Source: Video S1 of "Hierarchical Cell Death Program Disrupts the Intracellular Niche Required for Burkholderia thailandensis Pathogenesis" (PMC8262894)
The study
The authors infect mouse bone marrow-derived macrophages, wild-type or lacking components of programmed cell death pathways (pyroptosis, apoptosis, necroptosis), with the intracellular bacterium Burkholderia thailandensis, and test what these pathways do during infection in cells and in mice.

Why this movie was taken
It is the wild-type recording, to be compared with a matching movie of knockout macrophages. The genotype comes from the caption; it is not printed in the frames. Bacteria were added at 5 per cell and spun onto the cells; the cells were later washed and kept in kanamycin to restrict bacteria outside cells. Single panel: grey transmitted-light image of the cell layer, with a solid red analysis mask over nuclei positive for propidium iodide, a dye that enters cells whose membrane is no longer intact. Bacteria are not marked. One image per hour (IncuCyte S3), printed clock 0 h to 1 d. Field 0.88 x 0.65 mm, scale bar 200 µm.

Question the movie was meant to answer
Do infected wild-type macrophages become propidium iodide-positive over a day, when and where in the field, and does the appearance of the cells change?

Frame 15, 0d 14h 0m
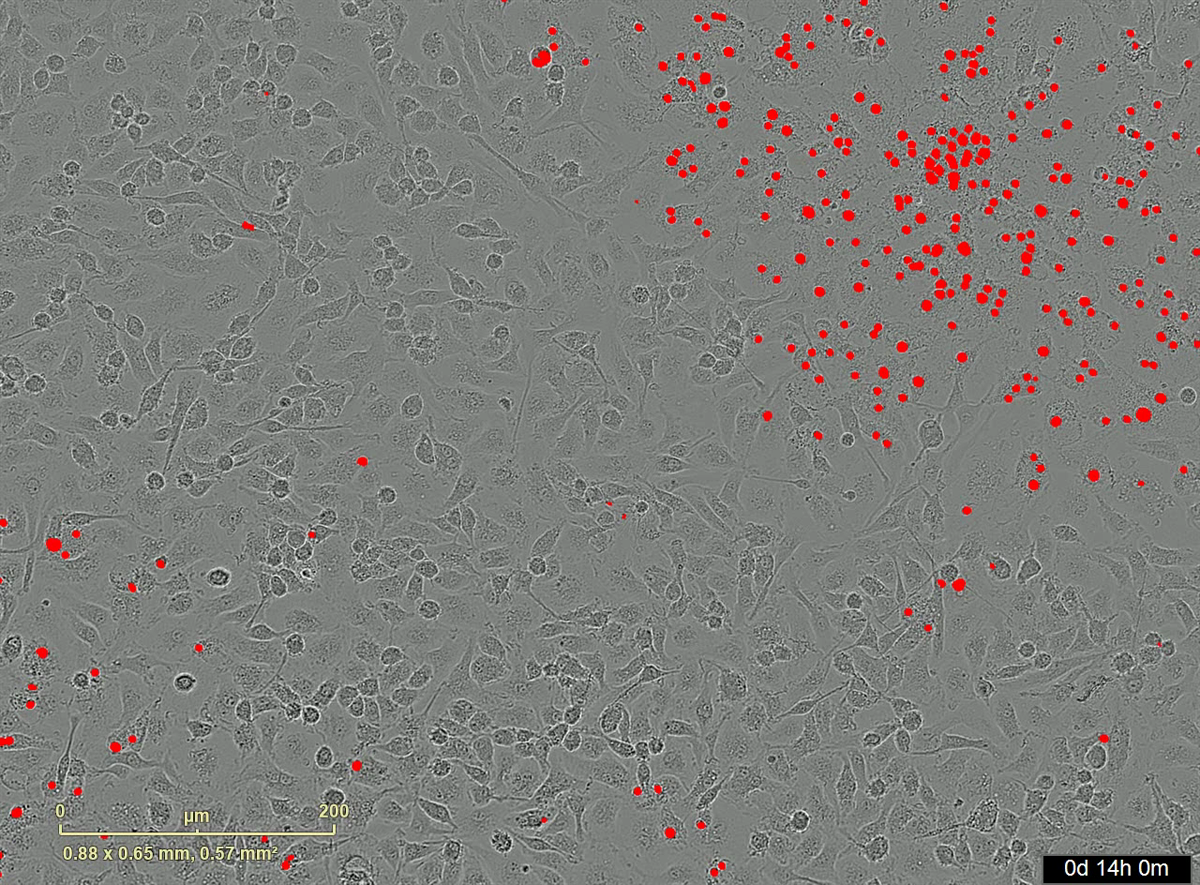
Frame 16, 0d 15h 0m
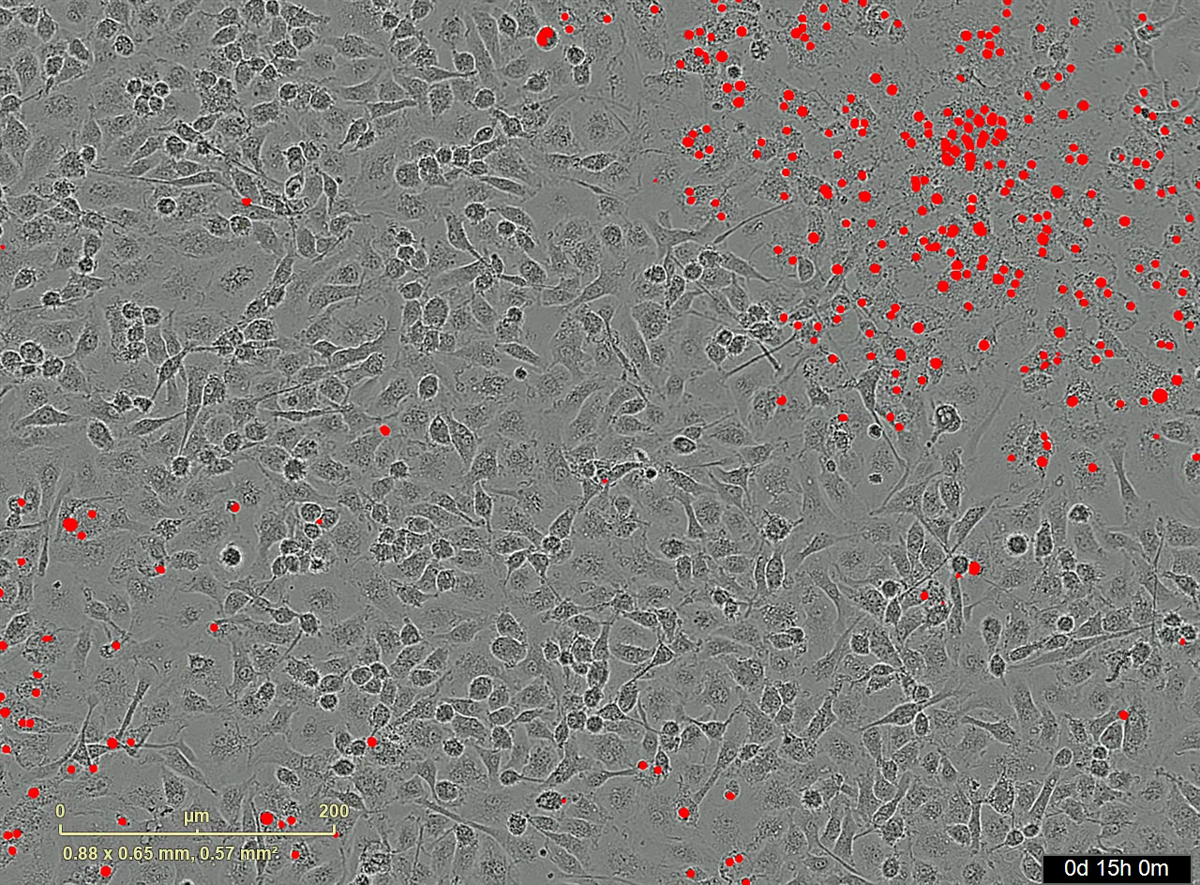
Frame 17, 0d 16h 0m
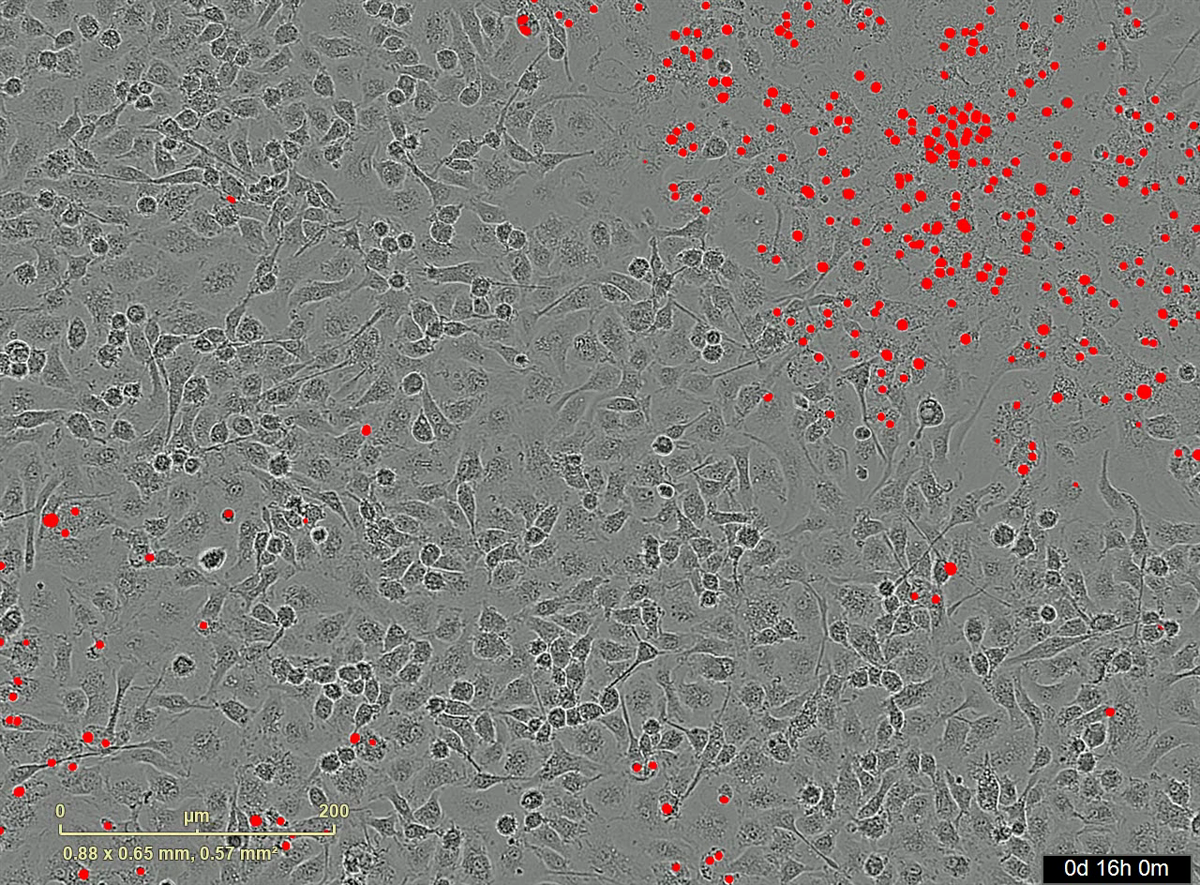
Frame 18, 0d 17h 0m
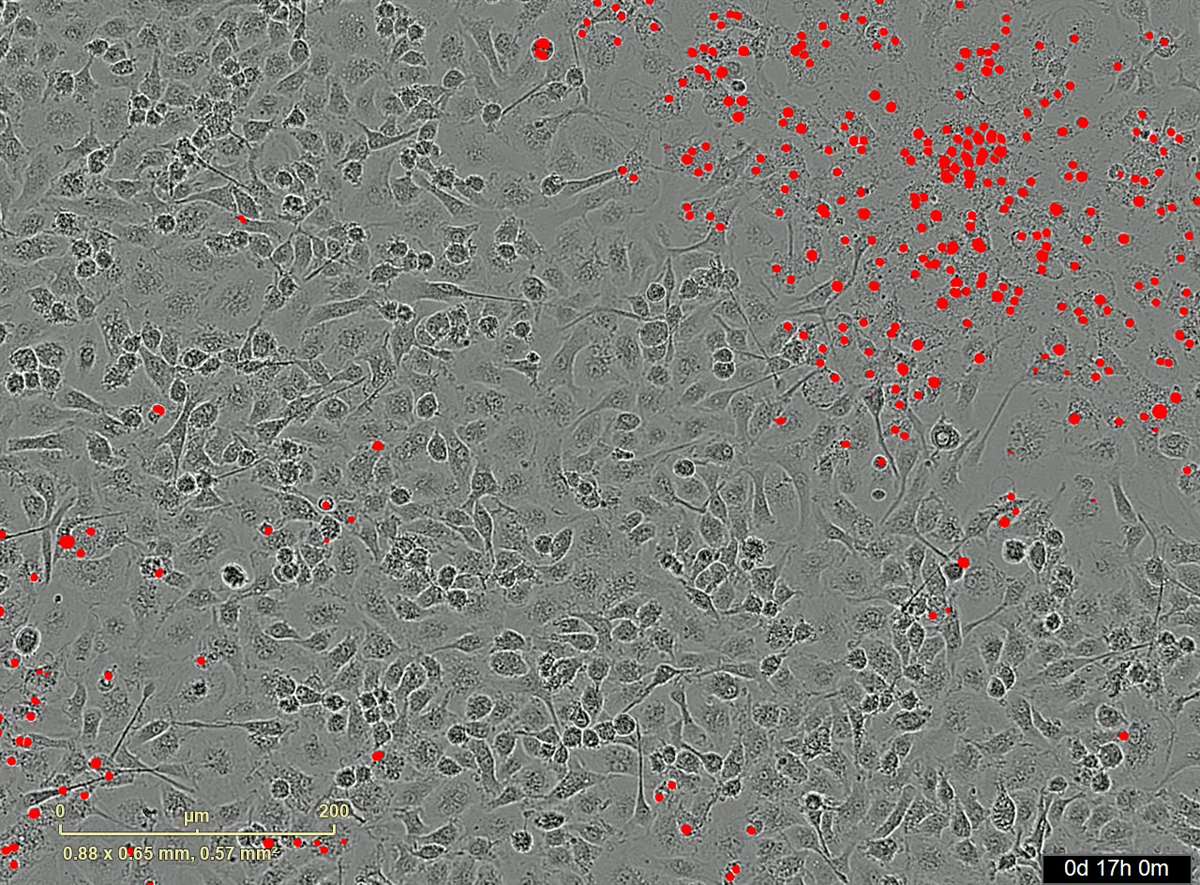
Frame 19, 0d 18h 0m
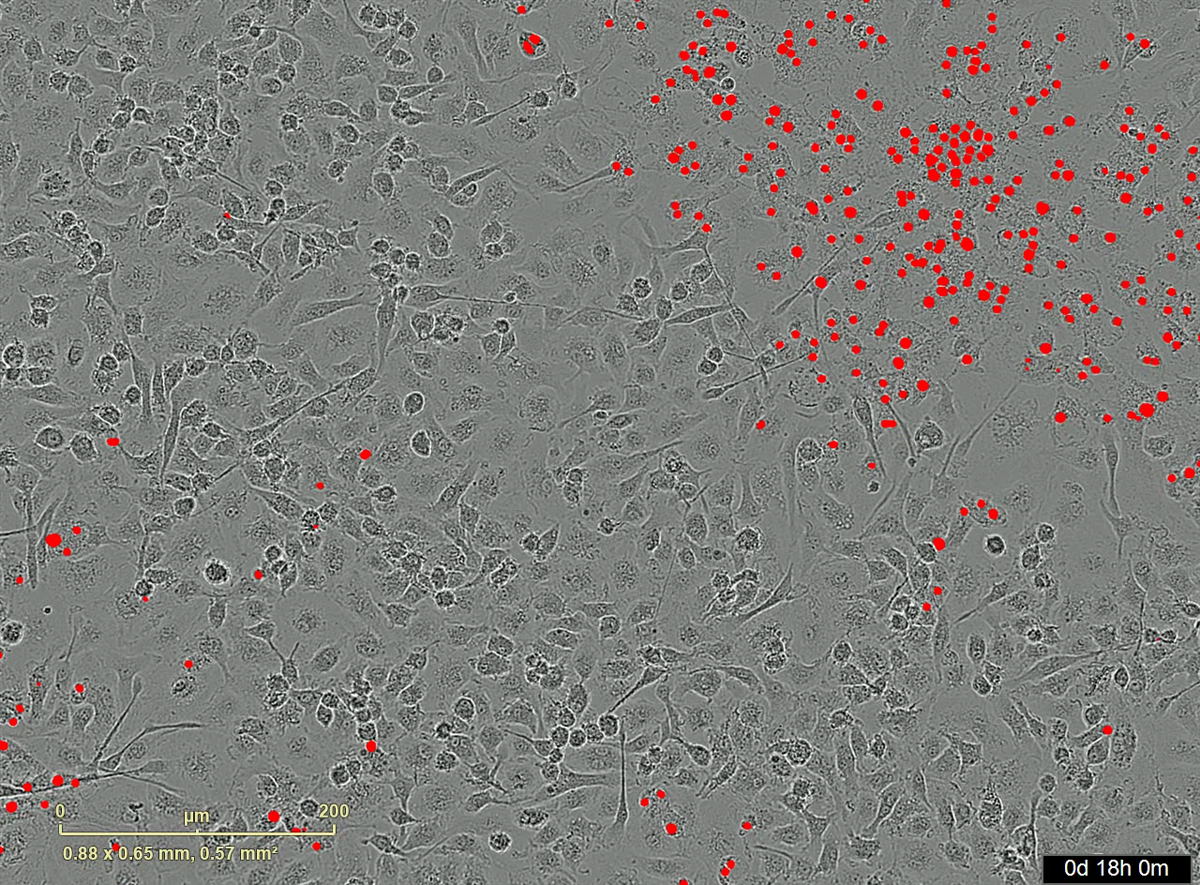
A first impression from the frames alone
Growth of separate death foci stalls at about the same time. Frames: the main focus expands until 14 h and is then nearly fixed to 24 h. The lower-left group, first gathering at 10-12 h, and the bottom-centre group, appearing around 13-14 h, also gain little beyond isolated nuclei after about 15 h, although they are younger and smaller. Inference: loss of niche inside one focus should stop each focus on its own schedule. A shared stop time favours a culture-wide change, such as interferon-driven priming of caspase-11, a soluble cytokine, or kanamycin becoming effective. Drift and the cropped left group weaken the comparison.

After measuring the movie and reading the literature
Death patches slow after about 15 hours
In this dish of infected macrophages one large patch of dying cells nearly stops growing after about 14-15 hours, as the paper's whole-well curves also show, and two small groups cut off by the picture edge slow at about that time, but their ages are unknown, so the movie cannot show that patches of different age stop together.

The decisive test, complete foci with known and different start times, cannot be run here: 1 focus is measurable and 2 groups are cut by the border.

What is seen. Infected wild-type macrophages die in a spreading patch whose growth nearly ends. New persistent objects in the main focus fall from 124 at 11-14 h to 21 in the following ten hours, and its outer radius stays near 220 um. The change falls before hour 15 under all five tracking settings. Live cells remain at the rim and scattered cells elsewhere still turn positive, so neither exhaustion of cells nor failing dye explains it.

The two small groups are weaker. The lower-left one gains 9 objects and then 5; at the strictest linking 9 and then 7, with any change between hours 12 and 19 acceptable. It slows but is not shown to stop. The bottom one is 6 nuclei, with 0-1 later. Their best-fitting change is also before hour 15, which agrees with the first reader. Their age is the problem. The first lower-left nuclei hug the left border from 7 h, about when the main focus starts, and later ones lie further in. It may be the rim of an equally old focus outside the picture. The bottom group touches the border as well. Common clock time therefore cannot be separated from common age.

The paper already plots the levelling-off: wild-type wells rise at about 7-14 h and then stay flat. A well average fits both a common stop and a synchronous start. The same figure narrows the cause: cells lacking RIPK3, MLKL or caspase-8/RIPK3 level off like wild type, while those lacking caspase-1/11 or gasdermin D keep dying to 22-24 h. The Methods give one kanamycin schedule, so the drug alone is unlikely.

What is inferred. The simplest reading is one cohort of infection begun together, each focus removing its own niche by pyroptosis, close to the authors' view. Against it, the bottom group is seen to start late and end at once, unless it too began outside the picture. A culture-wide signal remains possible: PMC7082077 showed that type I interferon and GBPs restrict fusion, but compared genotypes, not stop times. Nothing in this movie reports interferon.

Verdict: the plateau is real in 1 of 1 measurable focus and is in the source paper as a well average. A shared stop across foci of different ages is unproven. Several complete wild-type and Ifnar1-/- foci with known start times would decide it.

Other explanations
1. Culture-wide acquired restriction, such as type I interferon inducing GBPs (about 25%; may act together with the best explanation). FOR: PMC7082077, a matching protocol in unprimed macrophages, shows interferon receptor or GBP loss increases fusion and death; best-fitting change before hour 15 in 3 of 3 groups. AGAINST: scattered background deaths do not fall at most settings, so any block is on spread rather than on all death; no interferon readout here. In that paper caspase-1 activation was higher, not lower, without GBPs, so the GBP/motility route fits better than caspase-11 priming. Test needed: Ifnar1-/- wells or conditioned medium; cannot be run.
2. Kanamycin becoming effective as sole cause (under 5%). AGAINST: one drug schedule in the Methods for all cells, yet pyroptosis-deficient wells keep dying and the quadruple knockout is overrun.
3. Artefact of drift, cropping, dye or mask (under 5% for the main focus; about 40% for the exact timing of the small groups). Common-window counts, flat radius and continued background staining argue against it for the main focus.
4. Local barrier: a cell-poor gap along parts of the rim from about 14 h. About 10%; live cells still touch the rim; predicts focus-specific stops. Not measured.

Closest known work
PMC8262894 (source, opened): plots the same plateau as a well average. Left over: whether separate foci share a stop time.
PMC7082077 (opened; figures not viewed), nearest other paper: same bacterium, MOI 5 and kanamycin schedule, unprimed mouse macrophages. Type I interferon and GBPs restrict fusion; interferon-pathway knockouts fuse at 6-12 h and lyse at 12-16 h. Same: a host limit on spread. Different: compares genotypes, not stop times of foci.
PMC8406320 (opened): IFN-gamma-primed human epithelial cells block giant cells through GBP1 and caspase-4 pyroptosis. Different: priming added beforehand, human cells.
PMC5988316 (abstract only): caspase-1 mediates macrophage pyroptosis; caspase-11 protects in lung epithelium.
PMC9317890, PMC7935137 (abstracts only): models of viral infection fronts and paracrine interferon; analogues.
What is left as new is only the focus-level shared stop, unproven here.

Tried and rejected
Grey-image phase correlation was replaced by registration on red nuclei. Counting every object with no earlier red nearby overcounts motile cells, so linked tracks were used and repeated under 5 settings with a free change point. That check made the main-focus result firm, agreed on the best hour for all three groups, and weakened the lower-left result at the strictest linking. The knockout movie could not serve as a several-foci comparison, because its layer is already fused. Searches for a shared stop time found none; title/abstract search is weak evidence of absence.

